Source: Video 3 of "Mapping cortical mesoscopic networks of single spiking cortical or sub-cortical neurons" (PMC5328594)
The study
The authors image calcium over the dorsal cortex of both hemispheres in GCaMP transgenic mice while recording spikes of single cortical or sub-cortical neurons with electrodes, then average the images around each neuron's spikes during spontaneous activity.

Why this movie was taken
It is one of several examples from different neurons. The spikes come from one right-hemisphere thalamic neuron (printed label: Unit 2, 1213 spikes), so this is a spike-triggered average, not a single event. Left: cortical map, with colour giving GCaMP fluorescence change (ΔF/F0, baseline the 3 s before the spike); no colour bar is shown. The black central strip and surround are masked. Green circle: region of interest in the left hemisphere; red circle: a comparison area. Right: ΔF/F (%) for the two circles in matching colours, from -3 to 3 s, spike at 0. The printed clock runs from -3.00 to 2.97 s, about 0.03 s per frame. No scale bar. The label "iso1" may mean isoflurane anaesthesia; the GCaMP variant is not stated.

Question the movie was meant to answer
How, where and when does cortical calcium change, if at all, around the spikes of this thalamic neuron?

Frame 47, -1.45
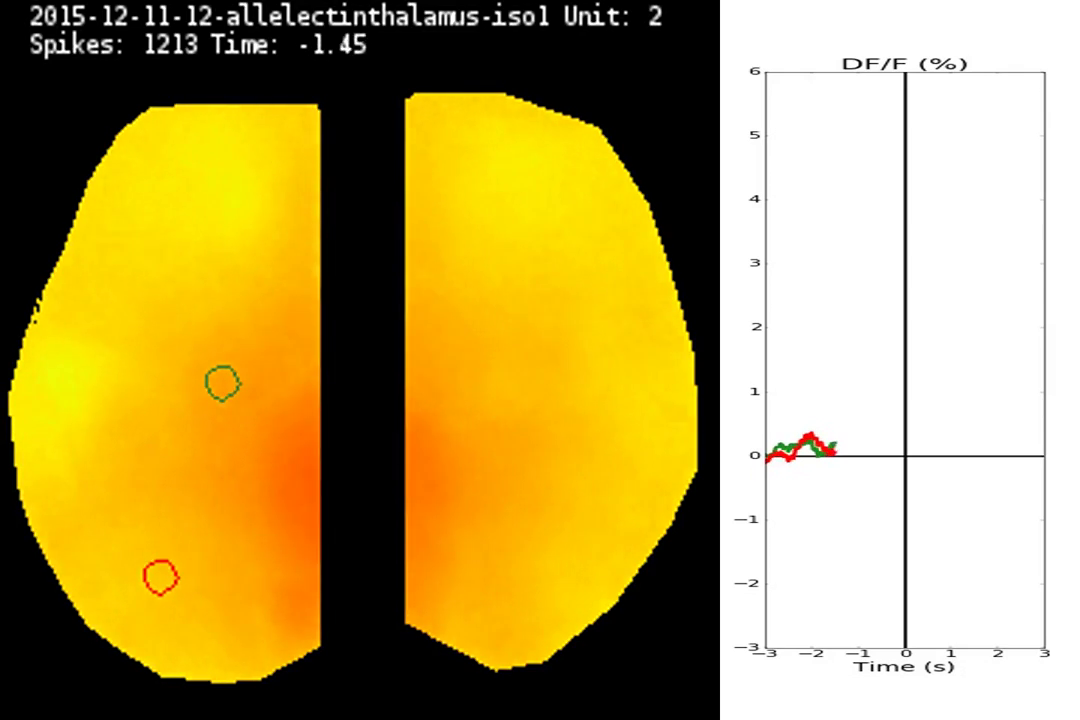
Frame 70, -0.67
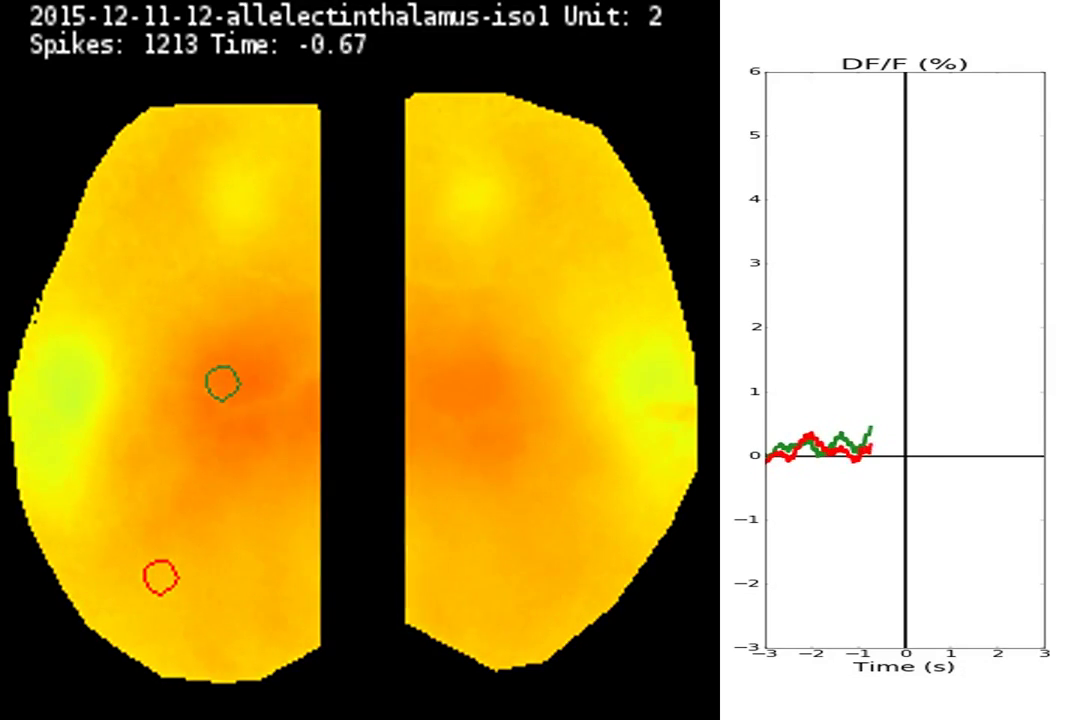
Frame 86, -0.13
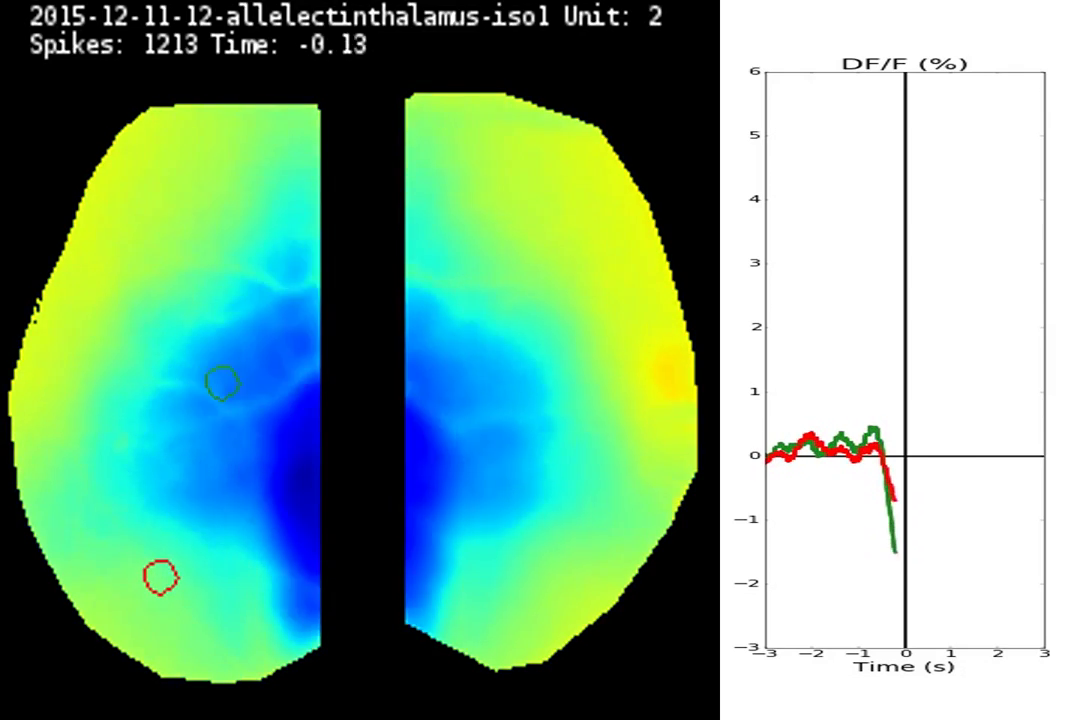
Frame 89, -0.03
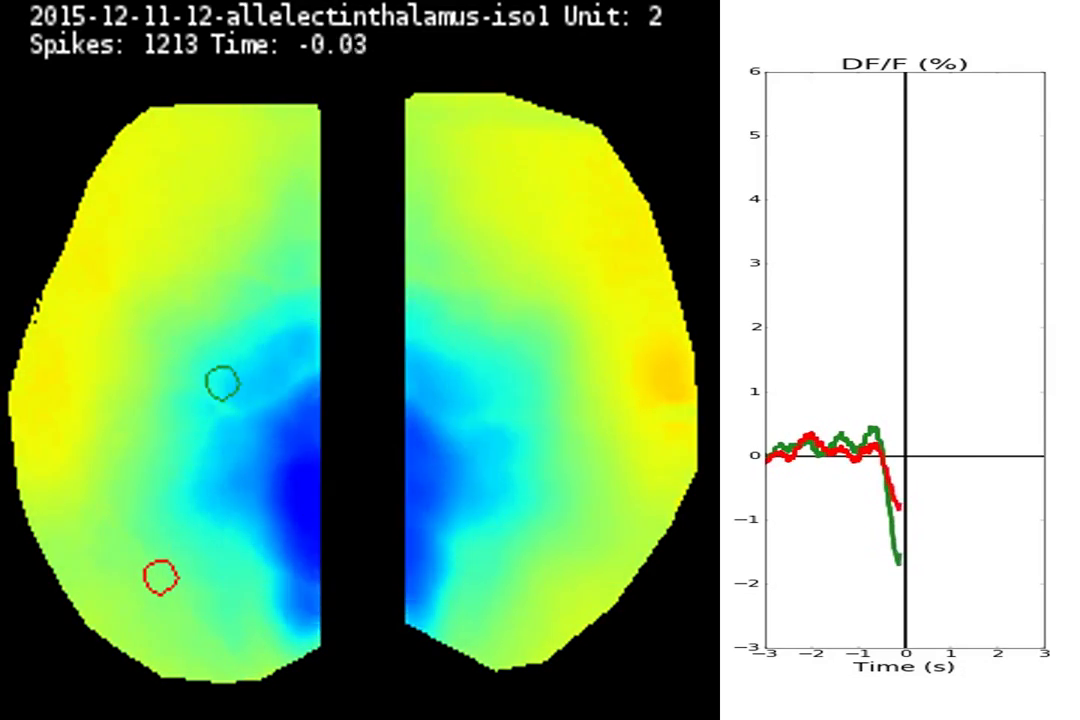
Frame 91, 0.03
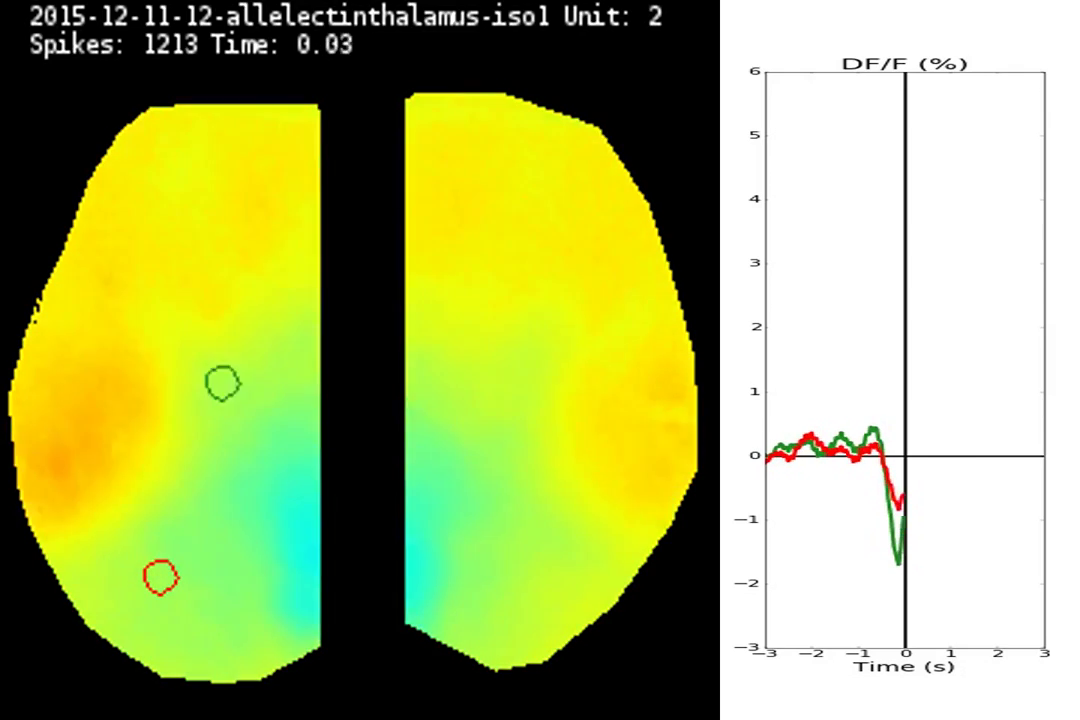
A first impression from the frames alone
A mirrored frontal and far-lateral network runs opposite to central and midline cortex through the spike-locked cycle. In the frames, discrete frontal patches and far lateral cortex are lowest at about -0.98 to -0.64 s, while central cortex is raised. At -0.30 s, when central and retrosplenial cortex collapse, nearly the same frontal and far lateral spots are the highest points of the map. Lateral cortex leads again at 0.03 to 0.07 s, then becomes relatively low, with frontolateral cortex, when the central foci peak at 0.20 to 0.30 s. The notes treat these as separate exceptions, but together they look like one bilateral network that alternates with, or is phase-shifted from, the central and midline network. Frontal and lateral sensorimotor areas are known to be reciprocally connected, so two competing networks is a reasonable inference. The thalamic spike might then mark a handover between them rather than a global off-to-on switch. Against this, the relative highs partly mean only that these areas dip less, and frontolateral and retrosplenial cortex rise together near 2.46 s.

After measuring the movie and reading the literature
Frontal and lateral cortex dip less, not oppositely
In this one spike-triggered average, paired frontal patches and far-side cortex stand out mainly because they change less than the centre, and only one of the four patches (right far-lateral) failed to follow the centre reliably.

The tests that would settle this cannot be run from the movie: it holds one average around 1213 spikes of one neuron, without single events or shuffled spikes. What follows is about that average.

Dorsal cortex dips before the spike and rebounds after it. The first reader saw frontal patches and far lateral cortex low when the centre was high, and high when it collapsed, and proposed two competing networks.

The contrast is real for the frontal pair. Both patches lie below their surroundings at -0.81 s and above them at -0.30 s, by 3 to 5.6 temporal SD. Neither lateral patch flips as clearly.

The opposition is not supported. Eleven of twelve regions reach their minimum together at -0.10 s, as do 96.3% of pixels within one frame. Three of the four patches follow the centre better than any time-shifted copy. The fourth, right lateral, at the mask edge, does not (p 0.10). Subtracting the field mean turns the group correlation from positive to -0.92, but a one-mode surrogate does the same, a documented pitfall. That surrogate explanation works in the main movie and Video 1, not in Videos 2 and 4.

The frontal rise while the centre falls, which I first took as real divergence, is matched by ordinary wander in 47 and 22 of 102 windows; only right lateral is unusual (1 of 102). I withdraw it as evidence.

Two things remain. The patches are not simple scaled copies (R2 0.01-0.54), and their residuals covary (0.34-0.90), though no more strongly around the spike than long before it. And they recover 45-80 ms earlier than the centre in four of four patches, while frontal cortex falls 50-70 ms later in two of two. That is one to three frames.

I infer, without testing it, that the extra component is the bilateral barrel-motor network, which the barrel-neuron movie shows and the paper reports. Frontal-lateral pairing repeats in two of three other movies and fails in Video 2. The opposing partition repeats in none of three, though in Video 4 hindlimb cortex departs from the rest and the group leads by 0.40 s.

The paper appears to plot this neuron in Fig 6B and a supplement (identity inferred). A similar thalamic cell keeps its limb-cortex dip and rebound across four spiking modes. I found no claim of alternating networks. A handover is unlikely, cause is untested, and the result is ordinary.

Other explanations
1. Two competing networks with the spike as handover, about 5%.
For: frontal contrast flips in 2 of 2 patches; right lateral does not follow the centre; retrosplenial/central fall while frontal is slightly up at -0.40 s.
Against: common trough; positive raw r in 3 of 4 patches; 0 of 3 other movies. The frontal rise while the centre falls (-0.67 to -0.40 s, 0.08/0.10%) is ordinary: changes as large over 8 frames occur in 47 and 22 of 102 windows outside the event. Left lateral 80 of 102; right lateral 1 of 102.

2. Staggered recruitment, about 12%.
For: half-recovery is 45-80 ms earlier in 4 of 4 patches and half-fall about 70 ms later in 2 of 2 frontal patches against central, stable to moving the ROI.
Against: only about 50 ms later against retrosplenial; left lateral does not fall late; 1-3 frames of one average; grouped lag zero.

3. Averaging noise behind the pre-spike low, about 8%.
For: group contrast is already -0.26 on average from -1.6 to -1 s and wanders to +0.31 after 1.2 s.
Against: frontal local contrast 4.4-5.6 SD.
The authors' random-spike example, for a different neuron, is nearly flat, so it is not a control for this one.

4. Display artefact, below 1% for the frontal contrast: no clipping, mirrored patches, global trace not removed. The right lateral spot lies at the mask edge, so an edge effect there is not excluded.

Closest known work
Nearest, opened: PMC5328594 (source). Same: these averages, the bilateral barrel-motor pair, the thalamic inhibition/excitation cycle. Left as new: only the small timing offset of frontal/lateral cortex in one average, untested on events.
PMC5489207, opened: subtracting the global signal mandates negative values; same pitfall, human fMRI.
PMC11116703, opened by keyword: retrosplenial component resembles the global signal in deep anaesthesia; no spikes.
PMC10645427, opened by keyword: later spike-triggered mapping including thalamus; no opposing-network statement in the passages read.
PMC3928052 not in the open collection. Vanni and colleagues on cycling modules is a memory lead, not found.

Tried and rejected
- Genuine brief counter-movement from -0.67 to -0.40 s: claimed in my first version, withdrawn for the frontal patches and left lateral after the window test (47, 22 and 80 of 102 windows as large); right lateral 1 of 102 stands.
- 'All ROIs trough together': corrected to 11 of 12.
- Lateral patches flipping like frontal ones: rejected, 0 of 2 beyond 3 SD.
- Pure scaled copy: rejected as a complete account (R2 0.01-0.54).
- Rank-1 explanation for all movies: rejected, holds in 2 of 4.
- General frontal-lateral coupling: fails in Video 2, where it is -0.40/-0.57 given hindlimb.
- Field-mean-subtracted values in a check were mostly NaN, redone in a check.

